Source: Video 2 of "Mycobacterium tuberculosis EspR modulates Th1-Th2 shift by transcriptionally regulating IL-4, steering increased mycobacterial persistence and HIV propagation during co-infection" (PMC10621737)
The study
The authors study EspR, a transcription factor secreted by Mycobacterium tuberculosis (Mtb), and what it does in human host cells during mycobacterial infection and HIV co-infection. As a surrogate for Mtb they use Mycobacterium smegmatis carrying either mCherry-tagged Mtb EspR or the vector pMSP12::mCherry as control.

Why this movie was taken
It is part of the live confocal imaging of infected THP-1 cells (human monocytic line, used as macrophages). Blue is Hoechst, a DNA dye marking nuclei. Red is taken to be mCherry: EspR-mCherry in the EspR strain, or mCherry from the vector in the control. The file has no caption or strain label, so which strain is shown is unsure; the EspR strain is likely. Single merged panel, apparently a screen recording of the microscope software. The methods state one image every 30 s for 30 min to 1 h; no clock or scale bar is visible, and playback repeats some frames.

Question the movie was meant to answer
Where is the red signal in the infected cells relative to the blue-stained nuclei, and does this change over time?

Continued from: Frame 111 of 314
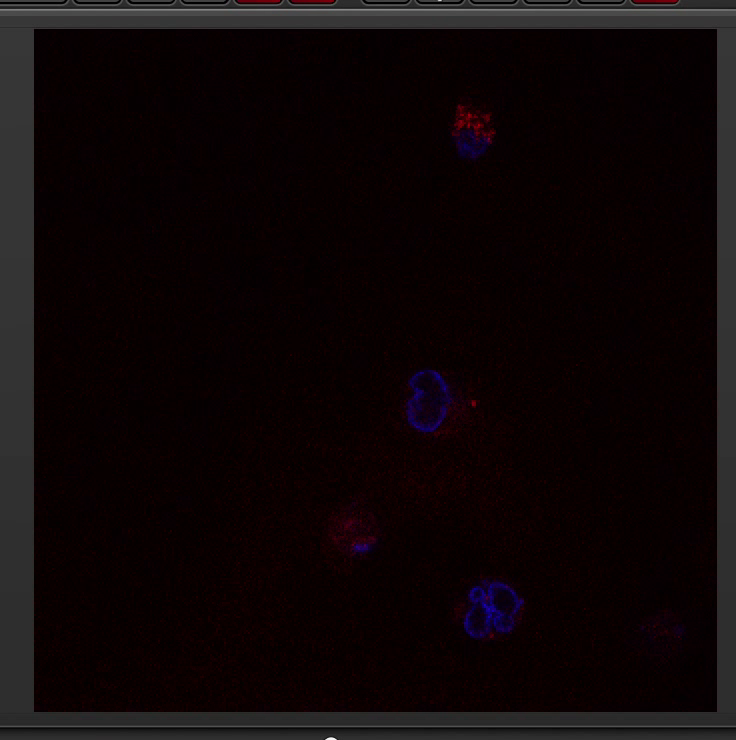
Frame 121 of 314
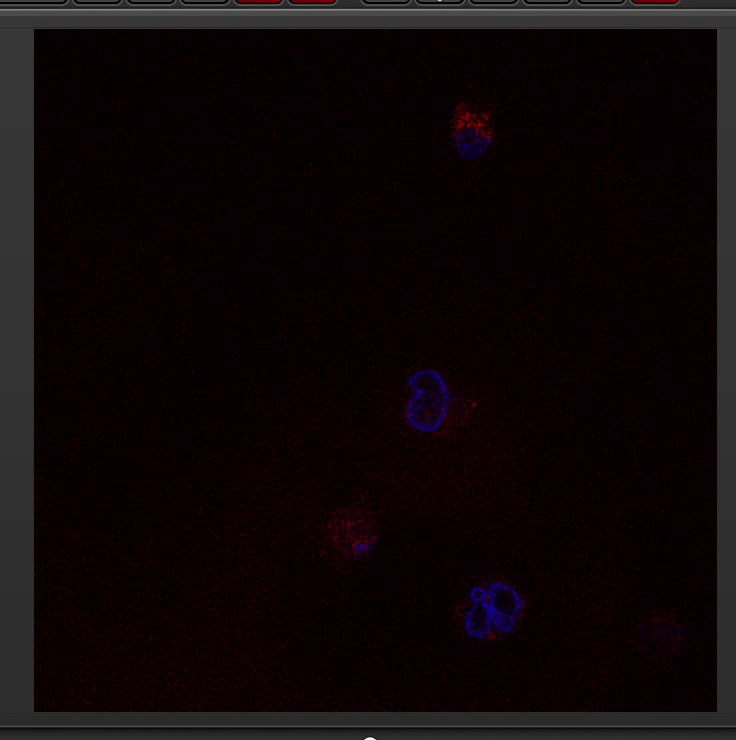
The bacterium or vesicle near the kidney-shaped nucleus probably slips partly out of the optical section again. Its punctum starts compact, fades almost into the haze and partly recovers, about where it was. The nucleus keeps its overall outline, although its notch now looks wider; a small depth change or slight flexing of the fold could do this. Weak mCherry speckle remains over its interior, no stronger than the haze outside. The interior signal rises a little as background rises and shows no gain of its own as the punctum dims.

In the diffusely labelled cell, the haze turns grainier and a few grains border the DNA patch. They could be small vesicles in the cytoplasm, but noise is also likely, and contact with the patch is not import. The granular cap looks finer and more merged but stays on its side. The many-lobed nucleus keeps dim hollows, and the mCherry grain at its outer edge, visible since about frame 44, is still there, probably in cytoplasm.

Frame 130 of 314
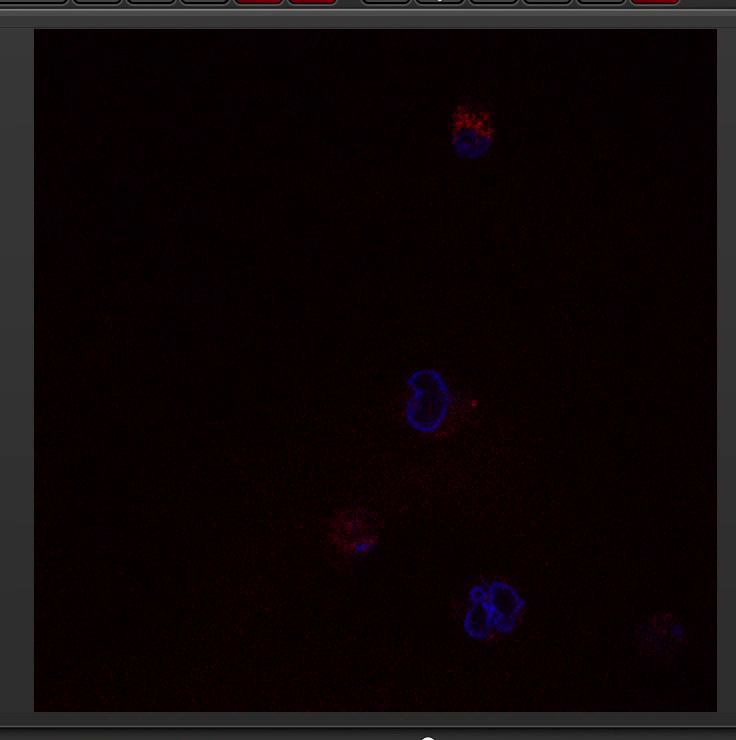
The clearest gain is in anatomy. In the heavily loaded cell, Hoechst now resolves a partial rim around a darker interior, and the mCherry granules stop at its near border. This makes the cap more convincingly cytoplasmic, probably bacteria or vesicles packed against the nuclear envelope. The cell near the field edge gains a small Hoechst patch at one margin with mCherry grains beside it, supporting the view that it is a nucleated cell partly out of the section.

The kidney-shaped nucleus continues to widen slightly, and the mCherry signal over its interior is now clearly weaker than the haze outside. That is the expected order if the section is nearing the middle of a nucleus that holds little mCherry. The punctum beside it flickers in brightness without moving closer. The many-lobed nucleus keeps dim hollows, and the mCherry grain at its outer edge fades. The diffusely labelled cell's haze contracts a little as background falls, which does not show protein loss, and its DNA patch gains no mCherry.

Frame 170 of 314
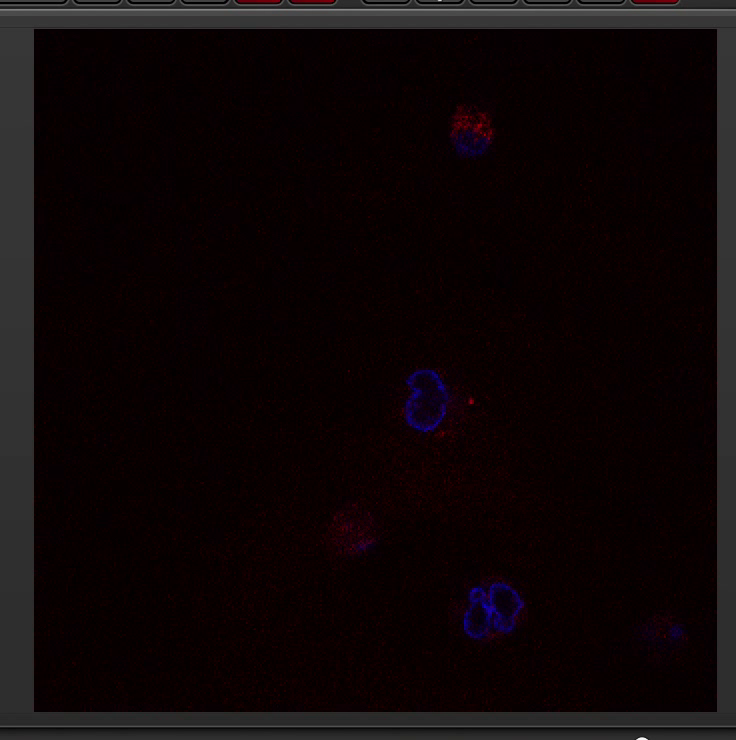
The macrophages still keep mCherry mainly outside their clearly sectioned nuclei through this longer stretch. The punctum near the kidney-shaped nucleus fades almost completely, then returns compact and bright and stays so, at nearly the same distance from the rim. Another full recovery fits a bacterium or vesicle held in place and moving slightly in depth, not one emptying its protein. The nuclear interior stays dark, with no mCherry gain as the punctum dims or returns.

The heavily loaded cell's partial Hoechst rim blurs, and a few mCherry granules now reach down one flank and seem to overlap its edge. They probably lie in cytoplasm beside or above a nucleus cut near its surface, so this is not import. The diffusely labelled cell's DNA patch dims under a persistent haze, while the edge cell's patch becomes more compact and distinct, as expected if the section cuts nuclei at different heights. The many-lobed nucleus keeps clear hollows. Weak or slow import remains unresolved.

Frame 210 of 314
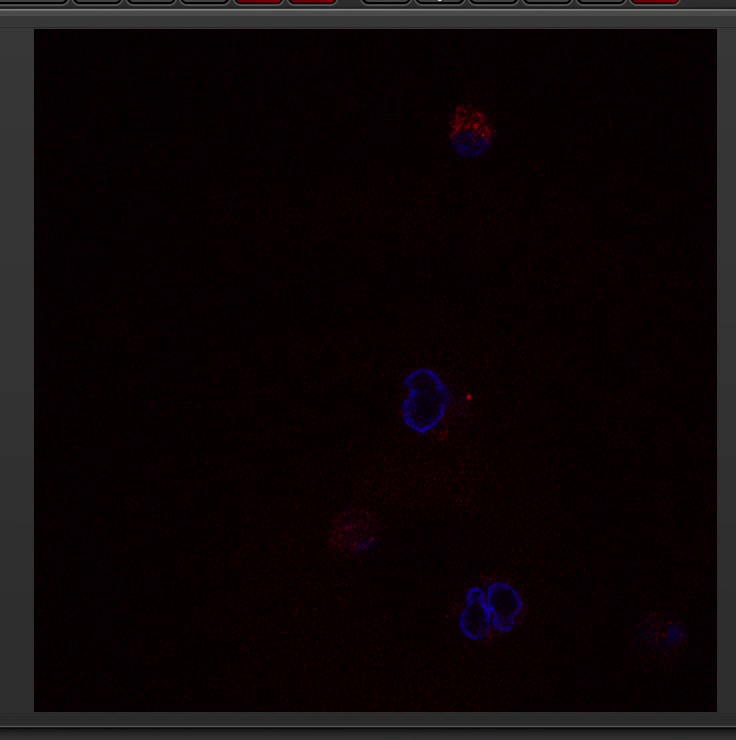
The macrophages keep mCherry outside the clearly sectioned nuclei, and the bacterium or vesicle beside the kidney-shaped nucleus now stays compact and bright throughout. It ends slightly displaced along the nuclear flank, but its gap from the rim is essentially unchanged, so it is probably held in the cytoplasm and is not travelling inward. A separate weak, granular mCherry patch at that nucleus's lower flank persists, probably marking vesicles or cytoplasm, while the interior stays dark.

The nuclei change shape modestly. The kidney-shaped nucleus's hooked notch becomes a smoother indentation, and the many-lobed nucleus's small upper lobe opens into the lobe below, supporting one folded nucleus over separate nuclei. Slow flexing of the envelope is possible, as is a small depth shift.

In the heavily loaded cell, mCherry granules still edge down one flank without spreading through the Hoechst region. The edge cell gains a few grains beside a broader, blurrier DNA patch, probably another depth effect and not import.

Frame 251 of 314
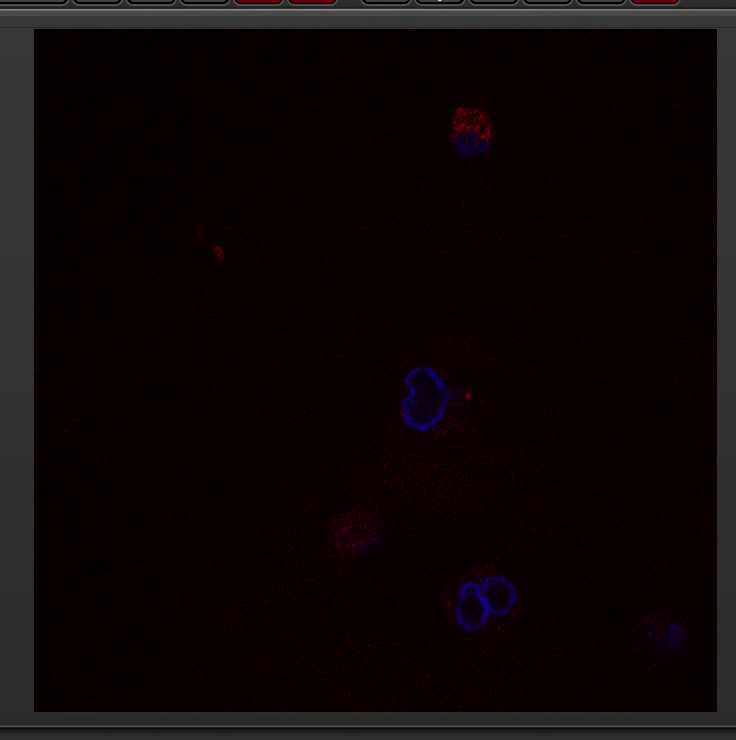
A mCherry-bearing object now enters the section from the far corner and drifts toward the cells, without detectable Hoechst. Between acquired images it advances roughly half to one nuclear length, turning as it goes, so that it appears as a streak, then a bent body, then two linked pieces, while the kidney-shaped nucleus and the capped cell stay put. *M. smegmatis* has no flagella and macrophages crawl slowly, so it is most likely a loose bacterial clump or cell fragment tumbling in the medium. It has touched no cell, so this is not yet a new uptake event.

The many-lobed nucleus shifts by about a sixth of a nuclear length toward the kidney-shaped one, which barely moves, so its cell or nucleus probably repositioned. Its lower lobe drops out of view and a partition reappears below its small upper lobe, through either refolding or a changed section; its hollows stay clear.

The punctum keeps a short gap from the kidney-shaped nucleus, whose interior is at background in mCherry, and the granular cap keeps its side. The diffusely labelled cell's haze mixes more with weak Hoechst signal, but its DNA patch has blurred, so import is not shown.

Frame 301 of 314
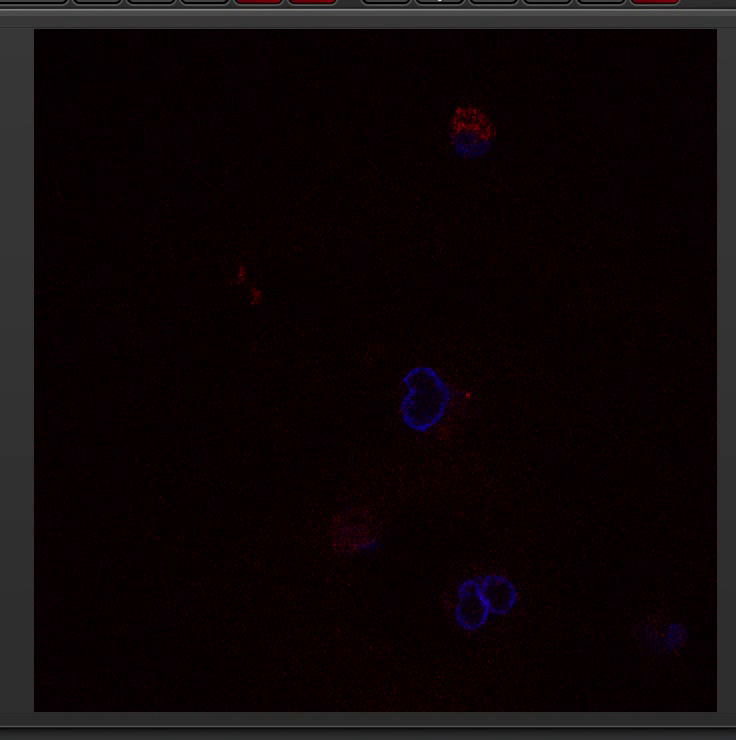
The drifting mCherry object makes one more step toward the cells, still as two pieces and still without detectable Hoechst, and then the recording stays on that image. Its halt well short of the kidney-shaped nucleus is therefore where the recording ends, and does not show that a bacterial clump or cell fragment has settled or snagged. The two pieces had already been visible as it tumbled, so they are probably parts of one loose object and not a new break-up. No uptake is seen.

In the cells, that single new image keeps mCherry mainly beside the nuclei. The punctum near the kidney-shaped nucleus and the granular cap hold their places, and the nuclear interior stays at background while haze remains outside it. The diffusely labelled cell's DNA patch forms a marginal streak with most of the haze beside it. The many-lobed nucleus remains a folded body with clear hollows. Nuclear import remains undetected here, though a weak pool is not excluded.

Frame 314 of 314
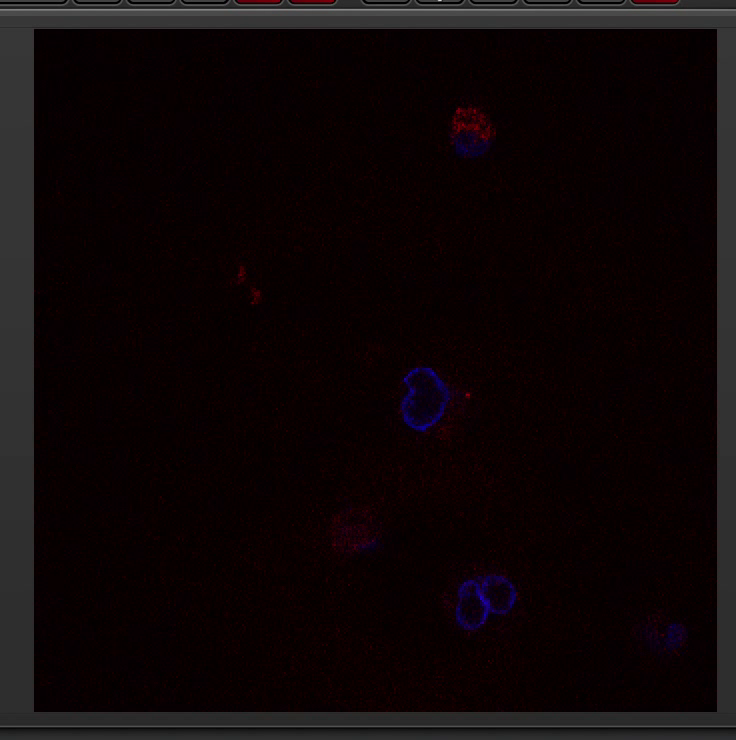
The macrophages cannot change over this interval, because these frames repeat the last acquired image down to its random grain. The two-piece object's final position short of the cells is therefore where the recording ends, with no evidence that it settled or attached.

Across the acquired series, the infected cells hold most mCherry beside their nuclei and none builds up inside. The indented nucleus first carries mCherry signal as strong as its cytoplasmic haze, then loses it as its outline widens and its rim clears, until its interior matches background while haze remains outside. A section moving from the cap of the nucleus to its middle explains this best, which makes the later images the better test. Bacteria or vesicles retained in the cytoplasm fit the cap and punctum. The diffusely labelled cell remains ambiguous, because its haze overlaps weak Hoechst signal. If this is the EspR strain, import could have happened before imaging, be too slow for this window, or involve too little protein to detect; in the vector control, mCherry would say nothing about EspR.

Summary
Macrophages engulf mycobacteria into phagosomes. Secreted EspR would have to leave the bacterium and phagosome, then enter the nucleus, to act on host DNA. The recording opens on the last acquired image (frames 1–31), jumps to the start of the series at frame 32, steps through 60 images to frame 255 and then holds. At the stated 30 s interval that is about 30 min. The opening mCherry clumps are the object that drifts in from about frame 232.

From frame 32, one macrophage keeps a granular mCherry cap beside its nucleus. Another holds a punctum that fades and returns, sliding along its nucleus by about a quarter of a nuclear length and part of the way back without closing in. That nucleus widens by about a quarter and changes from two-lobed to kidney-shaped. mCherry signal over it starts as strong as the nearby haze, halves at frame 96, and reaches background by about frame 190 while haze remains outside. The many-lobed nucleus ends with fewer compartments. A diffusely labelled cell keeps haze around a DNA patch that fades, returns and fades. The drifting object tumbles toward the cells, and the recording ends before contact.

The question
The movie answers this partly. mCherry lies mainly outside the nuclei, as granules, a punctum or haze, and none accumulates inside over about 30 min. Frames 190–255 show this best: the kidney-shaped nucleus and the many-lobed nucleus's hollows are near background. The one change over time is a loss of overlap, not a gain. In frames 32–95 the small folded nucleus has as much mCherry signal over it as its cytoplasm; a section grazing the nuclear cap, plus glow that also fills cell-free areas, explains this better than a nuclear pool later exported. The diffusely labelled cell stays ambiguous. A single section, unknown strain and low signal leave earlier, slow or weak import possible. The companion movie has no strain label either, so it cannot serve as a control.

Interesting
First, the folded nucleus loses its overlying mCherry signal as it widens and its rim clears. This could be a drifting section, or real unfolding with loss of nuclear protein. I am sure of the change and favour drift, because a nucleus near the field edge comes into view over the same period. Z-stacks with a lamin reporter would separate these.

Second, mCherry is packed on one side of one nucleus but diffuse in another cell. This could reflect intact bacteria gathered in phagosomes versus protein spread after lysis or release. EspR has been found outside cultured Mtb only with signs of lysis [PMC3315491], so release need not mean secretion. The difference is clear; the cause is a guess. LAMP1 and galectin-3 reporters, a bacterial wall label and uninfected controls would test it.

Third, the punctum flickers and slides along the nuclear flank at a nearly constant gap. Its flicker does not follow the other cell's DNA patch, so it probably moves within its own cytoplasm. I am moderately sure. Tracking it in 3D, with and without nocodazole, would test whether microtubules guide or hold it.

